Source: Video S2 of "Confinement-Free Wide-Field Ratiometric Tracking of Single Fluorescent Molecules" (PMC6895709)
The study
The authors present solution wide-field imaging (SWiFi), in which a thin oblique light sheet, just below the critical angle, is used to film single fluorescent molecules in solution without tethering or confining them. They use it to measure mobility and intensity ratios.

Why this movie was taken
It is the DNA-only reference for a DNA-protein binding test. No cells are present. The sample is purified 65-bp promoter DNA (LacCons+2) labelled with one red dye, ATTO647N, at position +15, without RNA polymerase. Bright spots on the dark background report the labelled DNA. One greyscale panel; exposure 5 ms, illumination power 350 mW, playback at 1/8 of real speed. No clock is printed. The white bar at lower right is 5 µm.

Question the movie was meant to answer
How do single labelled promoter DNA molecules look and move in solution by themselves, as a comparison for the sample incubated with RNA polymerase?

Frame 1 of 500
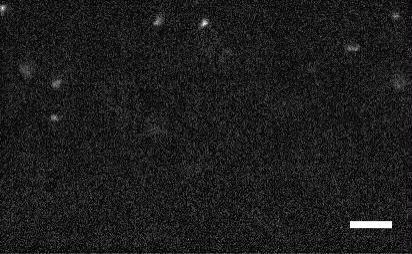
The system is a dilute solution of free promoter DNA: 65-bp duplexes of LacCons+2, a lac-derived promoter, each carrying one ATTO647N at +15, just downstream of the transcription start. DNA this short, about 22 nm, is well below the roughly 50 nm persistence length of duplex DNA, so each molecule should behave as a stiff rod tumbling and diffusing under thermal collisions. Bacterial RNA polymerase holoenzyme recognises such promoters through their -35 and -10 elements and can melt the DNA around the start site. Binding would add several hundred kilodaltons and slow diffusion. Without polymerase, this sample probes the mobility and brightness of the DNA alone.

Now the molecules are sparse and well separated, with about eight to ten distinguishable, so most can be treated as individuals. Some are compact and bright, probably near focus, while others are broad and faint, probably deeper or shallower in the illuminated layer. A few are stretched or double-lobed. For DNA this size, diffusion of roughly 40–50 µm²/s would carry a molecule nearly a micrometre during the 5 ms exposure, so motion blur is likely, although two neighbouring molecules could look similar. The rods themselves are far too small to resolve, and one frame cannot yet show their movement.

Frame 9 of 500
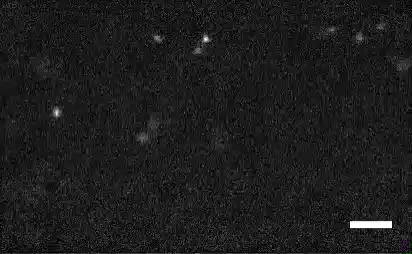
The promoter DNA molecules are diffusing freely in three dimensions, jostled by water. The opening exposure is held for three frames, so only about 30 ms have passed, at 5 ms per exposure. In that time the pair of brighter upper molecules has likely shifted about 2 µm, while others have moved about 1 µm or less in other directions, which argues against one uniform flow. Diffusion at the rate I quoted predicts about 2.3 µm in the image plane, but four or five links are too few to measure it, and easily followed molecules favour short steps.

Axial motion shows too. One molecule at left, apparently the same throughout, spreads into a faint patch midway and is now compact and bright. Width and brightness changing together point to passage through focus rather than dye blinking or protein binding. Likewise, two molecules now stand out where there was only faint haze, whereas the one at the upper edge has left view. The crossing of nearby paths makes some identities uncertain.

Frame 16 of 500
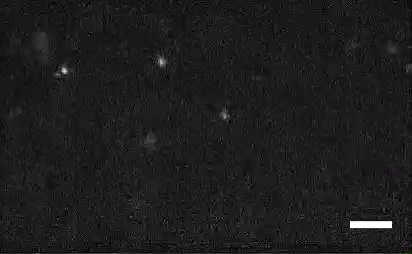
The promoter DNA molecules keep diffusing and exchanging through the thin light sheet. Over about 35 ms, the molecule left of centre, the clearest track, moved in steps of roughly 0.4–1.1 µm per exposure, some reversed, for a net 2.8 µm. Diffusion at the rate I quoted predicts about 0.9 µm per exposure and 2.5 µm overall, so free DNA explains this track, though one track cannot fix the coefficient.

The bright molecule farther left barely moved sideways, then broadened and dimmed out of sight, which suggests it drifted out of focus. Its short steps may be chance or brief surface contact; with no polymerase here, they need not mean protein binding. The central haze did the reverse, sharpening into a compact molecule. The upper-central pair faded separately; the last went abruptly, so bleaching or blinking is also possible. Two upper-left molecules converged, making their identities uncertain; closeness here does not show association.

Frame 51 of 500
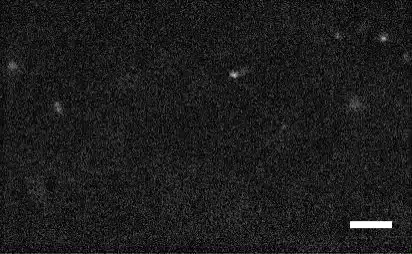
The promoter DNA keeps diffusing freely, and most of the population in the thin sheet has now probably been replaced. Over roughly 175 ms, the rate I quoted predicts about 4 µm of axial displacement, enough to carry most molecules out of focus. Similar numbers remain distinguishable, about seven or eight, so arrivals roughly offset losses to diffusion and any bleaching.

The left side shows this turnover directly. Several molecules share the area, and about 75 ms ago three were compact there within 3 µm of each other. One dimmed to nothing after about 45 ms; another broadened steadily into haze over 70 ms. The molecule there now first appeared 35 ms ago, more than 2 µm from the last trace of the dimmed one, so it is probably a new arrival. It has wandered about 1.7 µm net, against 2.5 µm expected. The three were lost separately, with no sign of association.

The central molecule's 1–2 µm tail may be movement during the exposure or a second molecule, since two lay side by side there 25–35 ms ago.

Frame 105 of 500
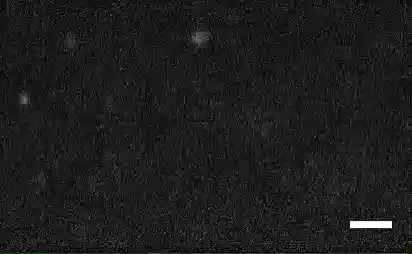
The promoter DNA is still exchanging with the surrounding solution, but fewer molecules now occupy the sheet: three are clear, against seven or eight about 270 ms ago. The population has stayed sparse for about 150 ms, dipping to two or three. Heavy compression alone does not explain this, because a less compressed exposure 145 ms ago shows only two. With so few present, chance alone could swing the count this much, so the balance of arrivals and losses holds at best on average. Bleaching may contribute.

Turnover is fast. On the left, two compact molecules about 2 µm apart and a third that broadened were all undetectable within about 45 ms. The quoted rate predicts about 2 µm of axial movement in that time, so escape from focus is plausible. The three now visible all appeared within the last 30 ms.

The broad molecule at right faded gradually over 90 ms while shifting only about 1.6 µm, which suits slow defocusing. Near the upper right, one molecule seems to stay within 1 µm over 45 ms, but in between it moved about 2.6 µm away and came back. Free diffusion therefore suffices, without surface contact or a bound protein.

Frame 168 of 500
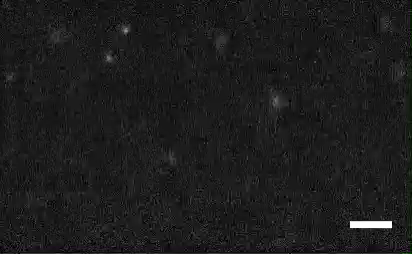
The promoter DNA remains a dilute population exchanging with the surrounding solution, and its numbers have recovered: about eight molecules are detectable now, against three roughly 315 ms ago. The count rose, fell to a few mostly faint molecules midway, then rose again. Such swings suit independent molecules entering and leaving the sheet, so the earlier dip needs no progressive bleaching, though single molecules may still bleach.

The quoted rate predicts about 5 µm of axial movement over this interval, so few of the original molecules probably remain. About 200 ms ago, one upper molecule appeared as a slanted streak roughly 1 µm long, matching the blur expected in one exposure; two close neighbours could look similar.

The two compact molecules at upper left, 4 µm apart, resemble a pair seen there 55 ms earlier but are probably newcomers. Of that earlier pair, one went from bright to undetectable between two exposures, so its dye may have bleached or blinked, and the other wandered to the upper edge and faded. The present two appeared only about 10 ms ago.

Most detections lie in the upper half, probably reflecting uneven illumination or focus rather than DNA clustering.

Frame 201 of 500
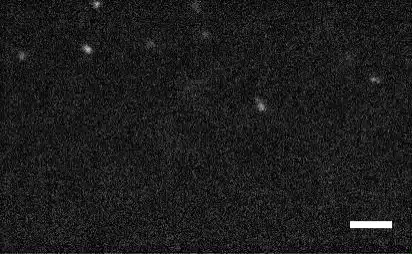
The promoter DNA keeps diffusing independently, and its close encounters come apart. About 30 ms ago, three molecules lay within roughly 6 µm of each other, upper left of centre. Now two compact molecules and possibly a faint haze match them at shifts of about 2 µm each, close to the 2.3 µm predicted for free DNA. They spread apart and did not travel as a unit, so this looks like chance proximity.

Numbers fell to four or five within 25–55 ms, then returned to about eight, again suggesting exchange rather than progressive bleaching. Streaks midway pointed in different directions, which fits diffusive blur better than shared flow.

At upper left, one molecule possibly broadened, then sharpened over 80 ms, consistent with leaving and re-entering focus. Its net shift, about 1 µm against 3.8 µm expected, could be chance or a replacement molecule. Detections still favour the upper half despite turnover, strengthening the illumination or focus explanation.

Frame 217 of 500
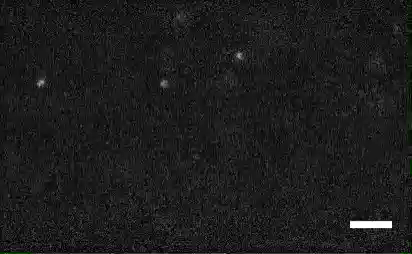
The promoter DNA keeps moving in and out of the focal depth, and over these 80 ms the swings are fast. About ten molecules were detectable early on. After 35 ms mostly hazes remained, two compact molecules stood out again 5 ms later, and by 55 ms hazes dominated once more; now three molecules are compact. The hazes suggest that DNA was still present but out of focus. The remaining drop could be chance, or faint molecules lost to compression.

In the last 15 ms, a bright central molecule spread into haze while a faint neighbour sharpened, each shifting about 1.5 µm, close to the 1.6 µm predicted for free DNA. Both were visible side by side in the exposures between, so no single long jump is needed. Two other central molecules came within 1–2 µm and their blurs overlapped, so their later identities are lost and no binding can be inferred.

The far-left molecule can plausibly be followed throughout. It dimmed almost to nothing for about 15–20 ms, then returned compact and bright nearby. Its net shift of about 4 µm matches the 3.8 µm expected over 80 ms, so it shows both free sideways motion and a round trip through focus.

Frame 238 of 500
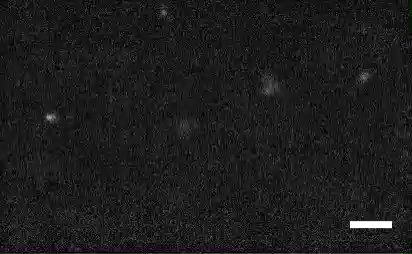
The promoter DNA keeps diffusing through focus, and these 105 ms show molecules spreading and sharpening while they travel. Right of centre, one molecule can plausibly be followed for 50 ms. It was stretched in several exposures and compact in others, then broadened steadily as it drifted out of focus. Its single steps ranged from about 0.2 to 1.6 µm, and its net shift of 2.8 µm is close to the 3.0 µm expected for free DNA.

Farther right, a compact molecule became Y-shaped, then elongated, and 15 ms later a streak about 2 µm long lay 4 µm away. Free DNA predicts about 1.6 µm in that time, so a second molecule probably came into view. The streak was then lost, and the haze that later sharpened into the compact molecule now there appeared almost 4 µm off, so it is probably another DNA again.

A pair near the right edge gave way to one broad haze and was undetectable 30 ms after it was clear. Overlapping defocused images explain this without association. The compact molecule left of centre was lost within 20 ms, by defocusing or bleaching. About five molecules remain, so exchange still fits.

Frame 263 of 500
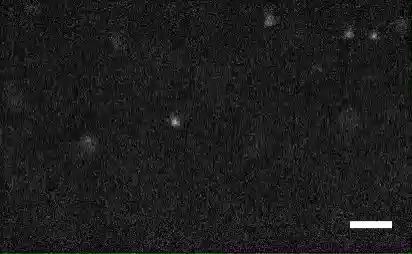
The promoter DNA keeps drifting through the focal depth, and over these 125 ms depth and sideways position change independently. The central haze sharpened into a compact molecule within 20 ms almost in place, then blurred again about 1 µm away, as expected if axial motion dominated by chance.

At lower left, one molecule broadened, partly sharpened again and then broadened over 60 ms. It seems almost still when viewed 20 ms apart, yet between single exposures it moved about 0.7 µm on average, near the 0.8 µm expected for free DNA once motion blur is allowed for. Its small net shifts were therefore reversals, not surface attachment.

At upper left, a streak about 1.5 µm long faded to haze, became a compact molecule 0.5 µm away after 25 ms, then dimmed through haze to nothing over the next 30 ms. That gradual loss points to defocusing more than bleaching.

Near the upper right, two compact molecules 3 µm apart now flank the site of one streak 20 ms earlier. A singly labelled duplex cannot yield two signals, so another molecule probably arrived or two were blurred together. About five compact molecules plus several hazes again fit exchange.

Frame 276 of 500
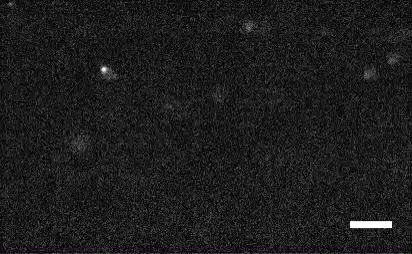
The promoter DNA keeps exchanging through the focal depth, and over these 65 ms some molecules can be followed closely while others turn over. The central one stayed compact and bright for 35 ms, moving about 0.9, 0.4 and 0.6 µm per 10 ms against 1.3 µm expected for free DNA. Such a run of short steps is possible by chance, especially in a molecule that happens to stay in focus. It then fell from bright to barely detectable between two exposures, without first broadening, so bleaching or blinking is as plausible as defocusing.

At upper left, a faint molecule appeared about 35 ms ago and brightened as it moved, by about 1 µm in each of the last 15 and 10 ms. It is now bright and compact beside a haze 1 µm away. Movement within one exposure could produce this, as could a second molecule at another depth.

At lower left, the molecule sharpened, vanished, and a haze returned nearby 35 ms later, either the same DNA or a replacement. The upper-right pair separated in focus within 10 ms, one blurring, which suggests independent molecules.

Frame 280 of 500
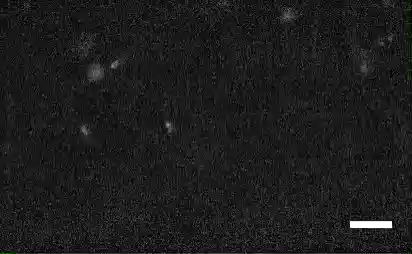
The promoter DNA shows its independence clearly here: at upper left, over 20 ms, two signals overlap and then come apart. The bright molecule and its neighbouring haze, about 1.2 µm apart, blurred into one patch, then appeared as two lobes 0.9 µm apart and separated to 1.5 and now 2.5 µm, while one broadened and the other stayed compact. My earlier option of movement within one exposure now looks less likely than a second molecule at another depth, though the overlap hides which became which. Two free DNAs should change their relative position by about 1.3 µm per exposure, so this parting fits.

Axial motion continues elsewhere. The lower-left haze sharpened into a compact molecule while shifting about 1.6 µm, near the 1.9 µm predicted. A central haze sharpened for 10 ms almost in place, then vanished within another 10 ms, by defocusing or bleaching. Its brief small sideways movement need not mean binding.

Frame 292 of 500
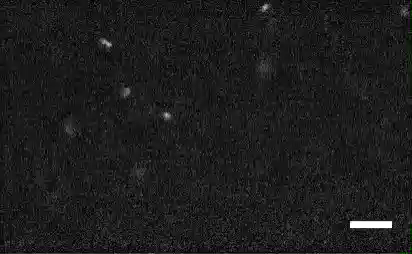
The promoter DNA keeps wandering without net direction, and the centre holds two molecules that are easily mistaken for one. The compact molecule there 60 ms ago was joined within 5 ms by another about 1 µm away, then blurred into haze and was lost. The newcomer can plausibly be followed for the remaining 50 ms. Its steps of about 0.5 µm per exposure correspond to roughly 20 µm²/s after allowing for motion blur, below the quoted 40–50; ten steps and selection for staying in focus could explain that. It moved left, then right and up, ending 2.0 µm from where it started, against 3.0 µm expected.

At upper left, the broader of the two separating molecules was lost within 10 ms, while the compact one blurred almost in place, another sign of independence. The latter can plausibly be followed for 45 ms. A second lobe lay within about 1 µm of it for 15 ms and then vanished, so another molecule probably passed through focus. A compact molecule 1.4 µm from its last trace may be its return.

The bright elongated signal above it appeared within 10 ms, so either one DNA moved during the exposure or two neighbours arrived.

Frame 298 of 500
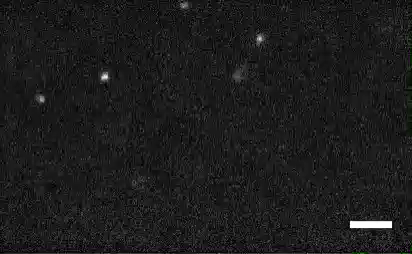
The promoter DNA keeps diffusing in three dimensions, and two molecules can plausibly be followed through every exposure for 30 ms. The elongated upper-left one moved about 1.1, 0.7, 0.5, 1.2, 0.7 and 0.5 µm per 5 ms. It faded to haze, stretched into a streak, then became compact and bright. Its return to one signal favours one DNA blurred by motion over the two neighbours I allowed earlier. All its steps tended downward, giving 4.1 µm net against 2.3 µm expected, but chance suffices because others went elsewhere.

The haze right of centre travelled 3.2 µm mostly leftward, alternately sharpening and blurring. Together, the twelve steps correspond to roughly 40 µm²/s, consistent with free 65-bp DNA, though broad signals are hard to locate.

Meanwhile, the far-left haze sharpened into a compact molecule, the central molecule vanished within 15 ms, and one appeared at the upper edge, so exchange continues.

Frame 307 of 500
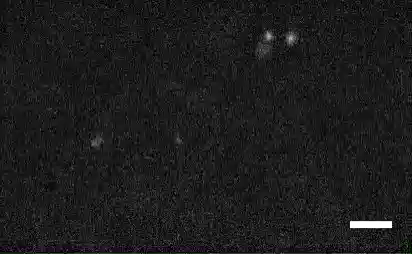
The promoter DNA keeps exchanging through the focal depth, and over these 45 ms nearby molecules leave focus in different ways. The far-left one broadened stepwise into haze while wandering about 0.6–1.5 µm per 5–10 ms, then was undetectable, as expected for diffusion along the axis. The upper-left one stayed fairly compact for 30 ms, moving about 2 µm net against 2.3 µm expected, then dimmed and was lost within 5 ms, so bleaching or blinking is as plausible as defocusing. Its long downward run did not persist, supporting chance over flow.

Three molecules now lie within about 3.5 µm at upper right. The rightmost sharpened from haze and moved only 1.3 µm in 20 ms. Over the last 10 ms the lower one blurred while approaching by about 2 µm, and a faint upper haze sharpened. Both were separate and visible in the exposure between, so a swap is unlikely. Arrival by separate routes suggests chance proximity, not association.

Two fainter molecules also appeared lower in the field.

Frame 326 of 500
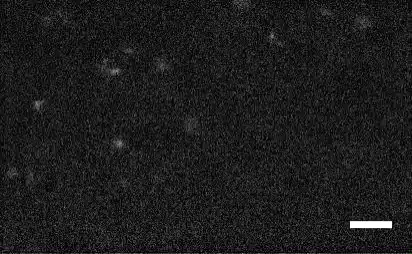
The promoter DNA keeps exchanging through the focal depth, and the chance group at upper right has come apart. Within 15–30 ms its molecules spread differently as one sharp signal moved away from a haze, and by 50 ms only one compact molecule remained there, so close approach again looks like coincidence.

That survivor, possibly the former haze brought into focus, can plausibly be followed for 45 ms. It moved right, then reversed, by about 1.3, 1.2 and 1.0 µm per 15 ms, against 1.6 µm expected for free DNA. Three steps from a molecule that stayed in focus do not show slowing.

The far-left molecule sharpened while shifting about 0.7 µm in 15 ms, was lost from focus or bleached, and either it or a replacement is there now.

Compact molecules fell to two midway, and at least twelve signals are now detectable, most of them faint. Arrivals contribute, but lighter compression here may also reveal dim molecules, so earlier low counts probably underestimated the DNA present.

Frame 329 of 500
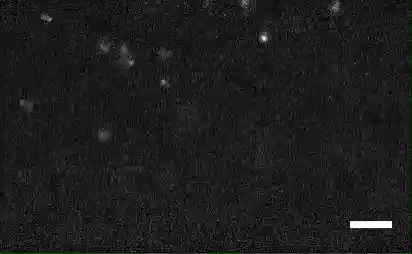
The promoter DNA makes short, independent random steps, and in these 15 ms several molecules can plausibly be followed through every exposure. Eight tracks give a root-mean-square step of about 0.7 µm per 5 ms, or roughly 25 µm²/s taken at face value. Earlier notes compared single-exposure steps with about 0.9 µm; a molecule that moves throughout the exposure is recorded at its average position, which lowers the expectation to nearer 0.8 µm. Allowing for this raises the estimate to roughly 40 µm²/s, still consistent with free DNA, although position error and nearest-neighbour linking add uncertainty.

Directions differ: the molecule below the upper-left group moved left and up by about 2.1 µm while broadening, whereas one at upper right moved right. Another there shifted only 1.1 µm and became compact and bright, probably by entering focus. Within the upper-left group, spacings keep changing, arguing against association. The faint lower-left pair was lost immediately, perhaps to heavier compression.

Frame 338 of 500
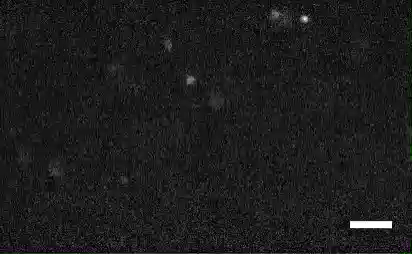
The promoter DNA keeps moving independently. The brighter of two central molecules can plausibly be followed for the full 45 ms. It travelled about 3.1 µm, mostly rightward, against 2.8 µm expected for free DNA. Its upper neighbour seems to have moved only 1.2 µm, but that link is insecure: 20 ms ago a compact signal and a faint one lay 1.3 µm apart there, and in the next exposure a single bright one remained by the faint one's position. A signal nevertheless lay about 3 µm from the brighter molecule for 40 ms, then parted to 5 µm in the last exposure. That steadiness was chance, since a 22 nm duplex cannot span such a gap. Allowing for blur, the brighter molecule's steps give roughly 25–30 µm²/s, unsurprising for one molecule chosen because it stayed detectable.

The upper-left group merged into one patch, resolved into two compact molecules 2.3 µm apart, blurred together, then left a single signal that is now faint haze. Overlapping paths and defocusing explain this without association, though identities are lost.

Right of centre, another molecule appeared compact and broadened over 25 ms. At upper right, the bright molecule may have arrived or sharpened from a nearby haze. Exchange therefore continues.

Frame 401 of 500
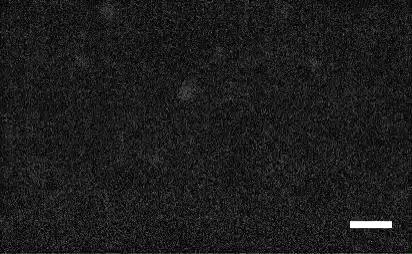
The promoter DNA keeps exchanging with the surrounding solution, and over these 315 ms free diffusion predicts about 5 µm of axial movement, so few of the original molecules probably remain. Between about six and ten signals were detectable over the last 50 ms, but now one broad central haze and a few fainter ones remain, none compact. Grain is better preserved here, so compression is less likely to hide sharp molecules. The fall took only one or two exposures, which fits chance defocusing and argues against gradual bleaching, though a brief illumination or focus change is possible.

A few molecules stay in view much longer than most. The central haze can plausibly be followed for 55 ms, during which it sharpened and blurred more than once. It wandered right and back, so its net shift was only 1.8 µm against 3.1 µm expected. Earlier, the bright central molecule from the start of this interval could be followed for about 115 ms. It moved about 5 µm, close to the 4.6 µm expected, although a close crossing with another molecule midway makes its identity less certain. Two pairs about 3 µm apart appeared near the centre some 70 ms apart, but they were different molecules, so that repeated spacing was coincidence.

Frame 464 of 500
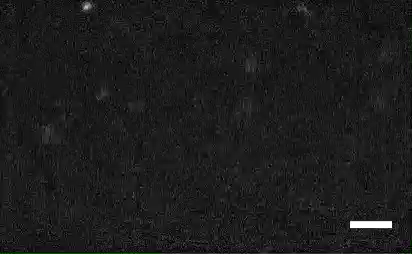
The promoter DNA returns to the focal depth within about 10 ms of the near-empty moment, then exchanges again. Compact molecules were back within two exposures, and about nine molecules were detectable at the fullest, roughly 105 ms ago. Now one is bright and compact, with several dimmer or hazy. So fast a recovery rules out depletion by bleaching and suits chance defocusing, though a brief focus or illumination change remains possible.

On the left, one molecule can plausibly be followed through nearly every exposure for the last 105 ms, alternately sharp and faint. It travelled about 8 µm down the field, against about 4.3 µm expected for free DNA. Its individual steps were ordinary and other molecules went elsewhere, so a chance run or an unnoticed replacement explains this better than flow.

A double-lobed signal at the upper centre, its lobes about 2 µm apart, was lost, one lobe through haze and the other near the upper edge, before the compact molecules later seen in that area appeared. Its overlap therefore shows no association. Detections still favour the upper half despite turnover, again pointing to illumination or focus.

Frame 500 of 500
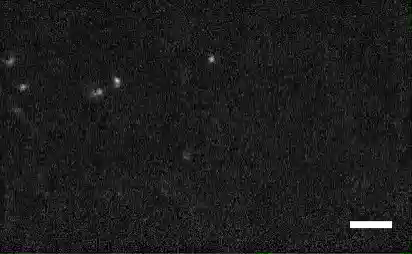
The promoter DNA keeps exchanging through the focal depth to the last exposure, with no sign of depletion. Eight or nine signals at the fullest fell to about five midway, recovered within 30 ms, and end at about seven, five of them compact. The right half emptied in the last 30 ms, probably through chance defocusing, although bleaching may remove individuals.

The far left shows turnover at close range. One molecule stayed compact there for about 50 ms, then spread into a broad haze within 10 ms as a neighbour 2 µm above it sharpened. About 20 ms later a compact molecule appeared beside the haze and may be its return. Several of these have since been lost. Of the two now 2.9 µm apart, one entered from the left edge within the last 20 ms, so their approach and parting were chance.

As a reference, steps across this movie average about 0.8 µm per exposure, or roughly 40–55 µm²/s after allowing for motion blur, with slow stretches and close encounters arising without polymerase. In the companion sample, binding would therefore need to show as a population-wide slowing, beyond individual slow tracks.

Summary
Purified promoter DNA, 65-bp duplexes carrying one dye each, diffuses freely as short stiff rods driven by thermal collisions. Over about 2.5 s, assuming one 5 ms exposure per frame, individual molecules changed direction at random and appeared compact in focus or hazy away from it. Numbers fluctuated as DNA exchanged with the surrounding solution: about three clear molecules at 0.5 s, eight at 0.84 s, at least twelve signals, most faint, at 1.6 s, almost none in focus for an exposure or two at 2.0 s, and seven at the end. Recovery, within about 10 ms at 2.0 s, argues against progressive depletion by bleaching, although compression makes faint counts unreliable. Close neighbours repeatedly separated, most clearly at upper left around 1.38–1.40 s. Across the whole movie, molecules moved about 0.8 µm per exposure with no net drift, or roughly 40–55 µm²/s after allowing for motion blur, in line with the 40–50 µm²/s I expected for DNA this size. Selected short tracks gave lower values, 20–40. With no cells or polymerase, this is physical motion, not a biological response.

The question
This movie answers largely. Single promoter DNAs look like sparse compact spots, short streaks or broad hazes, depending on depth and movement during the exposure. They move about 0.8 µm per 5 ms, in different directions, and usually stay trackable for only tens of milliseconds, although one central molecule (1.63–1.8 s) could plausibly be followed for about 170 ms. Frames 1 and 276 show the range of appearances; frames 276–280 show neighbours parting; frames 298 and 329 support the best tracks; frames 401–403 show loss and recovery. Nearest-neighbour linking and defocus leave the diffusion estimate uncertain by perhaps a quarter. Another clip from the paper with the same field size and length shows molecules spreading roughly half as fast, if its exposure is the same. That is the direction expected for polymerase-bound DNA, so the faster motion here supports the DNA-only reading, but file order alone does not settle which clip is which. Binding cannot be judged from this movie alone.

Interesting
1. Some molecules made unusually short steps, such as central ones at 1.32–1.35 s and 1.41–1.46 s. Chance is most likely (fairly sure), because long-lived tracks favour molecules that stay in focus; brief surface contact is possible. Filming at several distances from a passivated and an untreated surface, then comparing step distributions with simulated free diffusion, would test this.

2. Some compact molecules were lost between one exposure and the next, including a central one at 1.35 s and one at upper left at 0.79 s. ATTO647N could have bleached or blinked, perhaps influenced by nearby bases, but defocusing remains possible (low confidence). Varying laser power and oxygen removal, with immobilised DNA as a control, would separate these.

3. Compact molecules differed in brightness despite carrying one dye each. Depth and uneven illumination probably explain most of this (moderately sure), since about four fifths of detections lie in the upper half of the field, but dye–DNA contacts could contribute. Mapping the illumination and measuring intensity and fluorescence lifetime, with the dye moved to other positions, would test it. This matters if polymerase binding is to be read from brightness.

